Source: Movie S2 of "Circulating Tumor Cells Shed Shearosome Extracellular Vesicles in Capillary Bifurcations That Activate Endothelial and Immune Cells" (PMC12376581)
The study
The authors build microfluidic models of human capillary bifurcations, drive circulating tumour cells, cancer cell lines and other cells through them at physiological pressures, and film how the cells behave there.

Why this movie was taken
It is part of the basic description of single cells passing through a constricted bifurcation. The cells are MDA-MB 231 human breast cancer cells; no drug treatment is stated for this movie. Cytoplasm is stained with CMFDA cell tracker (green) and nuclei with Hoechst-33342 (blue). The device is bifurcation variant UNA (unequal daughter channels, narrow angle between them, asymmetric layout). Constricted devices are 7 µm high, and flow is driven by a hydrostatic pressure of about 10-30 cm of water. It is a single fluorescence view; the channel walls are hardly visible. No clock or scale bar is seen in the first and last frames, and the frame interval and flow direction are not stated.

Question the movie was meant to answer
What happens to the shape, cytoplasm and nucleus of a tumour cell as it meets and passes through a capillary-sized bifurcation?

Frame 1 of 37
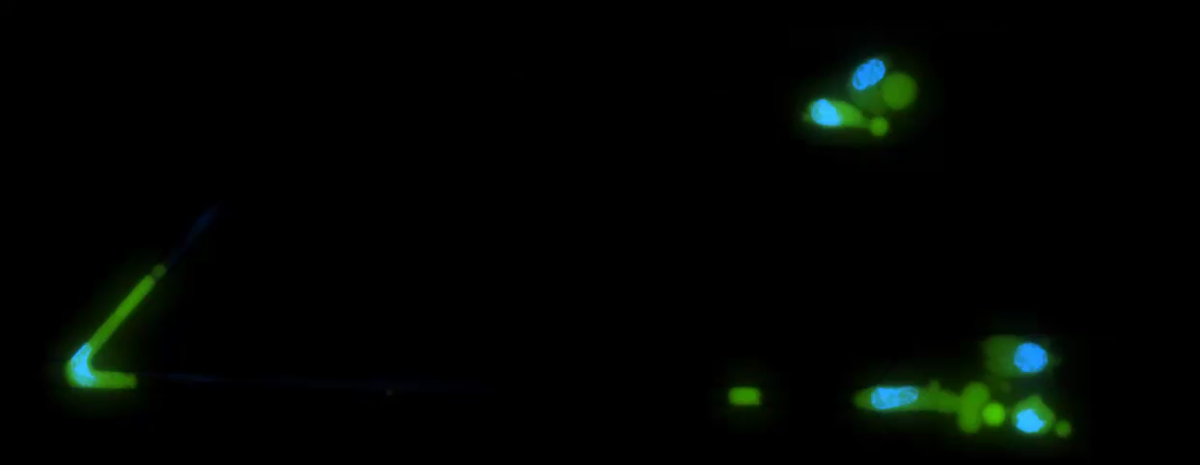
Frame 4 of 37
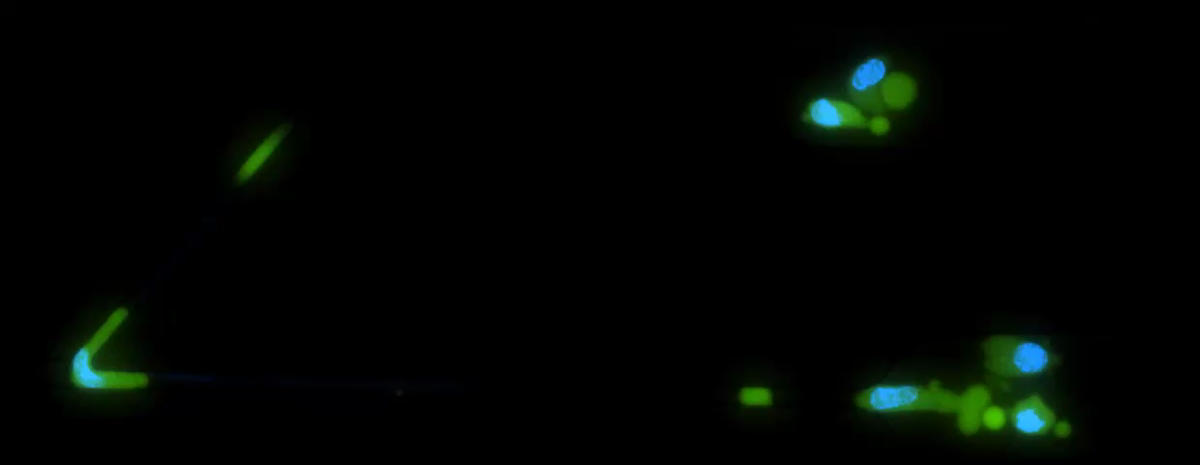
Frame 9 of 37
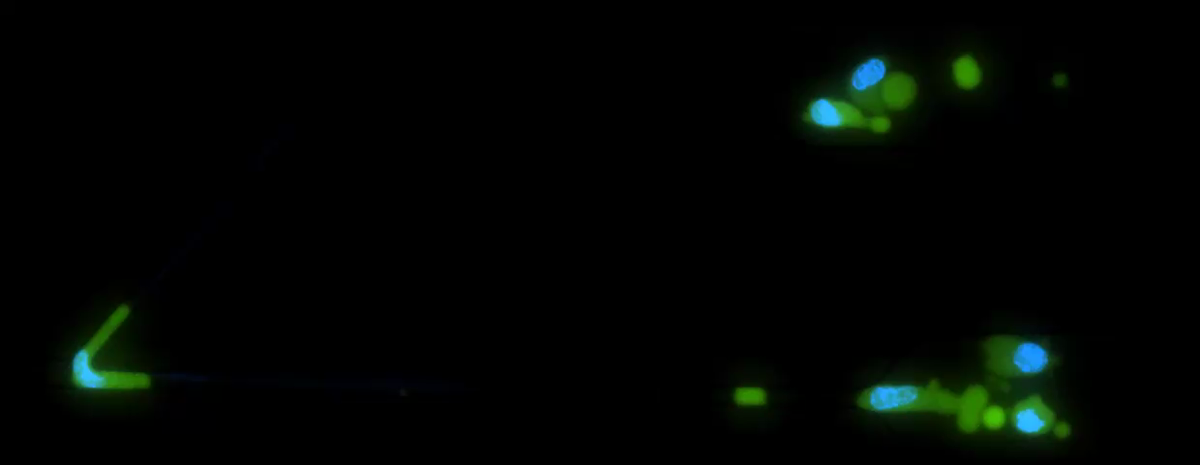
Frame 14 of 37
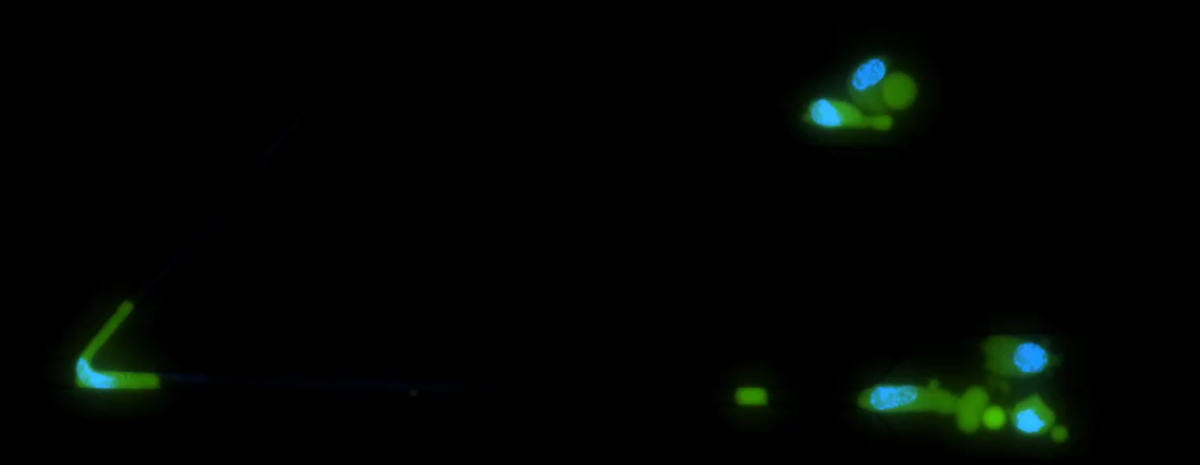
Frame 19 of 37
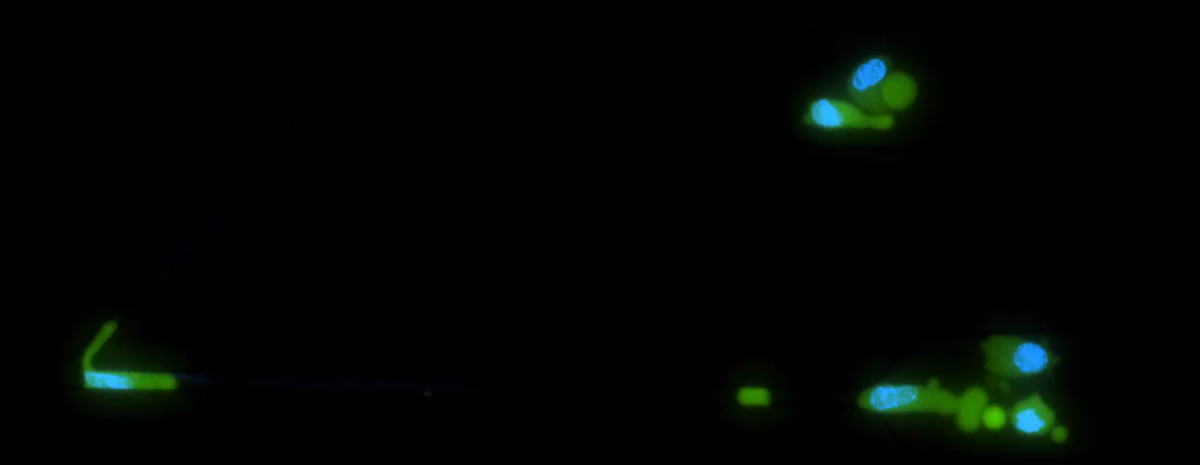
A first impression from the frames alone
A lodged tumour cell loses a large anucleate piece and its nucleus stays whole at the fork. Seen: the oblique arm develops a waist partway along (frame 3). By frame 4 a CMFDA-bright, Hoechst-negative piece is racing downstream and a rounded stub is left behind. The piece later rounds up and keeps its dye until it leaves the field by frame 13, so at least this piece sealed. Inference: the fork may trim migrating tumour cells and release large cytoplasmic vesicles, and the parent survives at least mechanically. The background states no fragmentation.

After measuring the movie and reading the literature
Cancer cell at a fork sheds nucleus-free pieces
In this movie, one breast cancer cell stuck across a capillary-sized fork loses about a fifth of its cytoplasm as a sealed, nucleus-free piece and then moves on with its nucleus unbroken, which is the main result the source paper already reports and pictures.

What this movie cannot test comes first: it has no membrane dye, propidium iodide or change of pressure, so shear as the cause and survival of this particular cell are taken from the paper.

What is seen is clear. One breast cancer cell, the only one watched at the fork, is bent across it with its nucleus at the corner and an arm in each daughter channel. The oblique arm necks in frames 2-3, and in frame 4 everything beyond the neck has gone downstream. The cell loses 20-23% of its green signal, depending on threshold, and the rounded piece with its tip vesicle carries that amount to within about 10%. The piece has no measurable Hoechst, and the nucleus keeps its area and signal through the break. Bystanders are steady, so this is no splice or bleaching step. Untidy readings exist: the moving piece reads low in frames 4-5, and the cell fades by 3% before the break.

The arm is cut again between frames 16 and 17. The cell loses 24k, and a streak found only in frame 17 carries 28k. A tiny satellite leaves the tail near frame 30.

An abrupt release occurs in 3 of 5 other movies opened: a brightfield cell, a tumour explant cell and a patient tumour cell, where 89k becomes 71k plus a nucleus-poor 19k piece. The one non-shedding control shows no step at its fork, though in another geometry. In the lysis movie both arms drain in several steps until mainly the nucleus is bright; I did not show a sealed piece there. These are examples chosen by the authors, so the counts are not rates.

The first reader's interpretation, that forks trim tumour cells into large cytoplasmic vesicles, is supported, except that the cells are pushed rather than migrating. It is also the paper's headline. The abstract says it, the supplement captions this file so, and Figure 1C prints what appears to be this event with an arrow at 92.9 s. The authors add dependence on geometry, pressure, size and actin, and viability tests. The supplementary figure images could not be opened, only their captions.

What is left is small: the dye balance and a second cut on the same arm in one cell. The paper already counts several vesicles per single cell. My earlier thought that the cut frees the nucleus does not hold up: the nucleus had begun to shift before the break and then paused. The finding is sound and already published.

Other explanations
1. A separate fragment or cell already lying against the arm; probability 0.04. For: no membrane dye; the tip vesicle is already distinct in frame 1. Against: arm continuous in frame 1, waist deepening in frames 2-3, stub ending at that waist, and the same sequence again in frames 14-17. A membrane marker is needed and cannot be run. 
2. Lysis with a burst of dye; probability 0.01. For: minor spill below about 10% cannot be excluded, and the paper recovers only about 10% of protein in vesicles against about 18% lost. Against: both products hold their dye; S7 is the positive case, with green falling from 563k to about 170k as diffuse streaks. 
3. Splice, bleaching or focus artefact; below 0.01. Against: bystanders are steady between frames 3 and 4 (619.7k to 618.7k; 64.9k to 65.6k) and the missing signal reappears in the piece. 
4. Active blebbing or apoptotic budding; probability 0.02. Against: break in the flow arm and immediate downstream acceleration; centrifugation and static controls in the paper. F-actin disruption raises shedding.

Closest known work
PMC12376581 (opened; source): same finding and apparently the same cell. PMC11042361 (opened, passages; its preprint): same fragments and Fig. 1C legend. After these, what is left as new is only the frame-level dye balance and the second neck on one arm. Headley et al. 2016 (in vivo cytoplasts): not found by search and not opened; known only as cited by the source, which says shedding was previously observed in vivo and attributed to shear. Abstracts only: PMC13197843 (capillary bifurcations break up tumour clusters, between cells), PMC13419584 (neutrophil cytoplasts in lung capillaries), PMC6187458 (droplet breakup at bifurcations).

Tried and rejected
Splice, bleaching and focus. Dependence of the loss on threshold: 19.8-23.4%, does not change the conclusion. Lysis, against S7. DNA in the piece. Frame 16-17 as pure retraction: rejected, because a 28k streak matches the 24k loss. Withdrawn from my first draft: counting S7 as release of a sealed piece, and the suggestion that the nucleus moves only after the first break. Absolute volume not computed (no scale in the decoded movie).

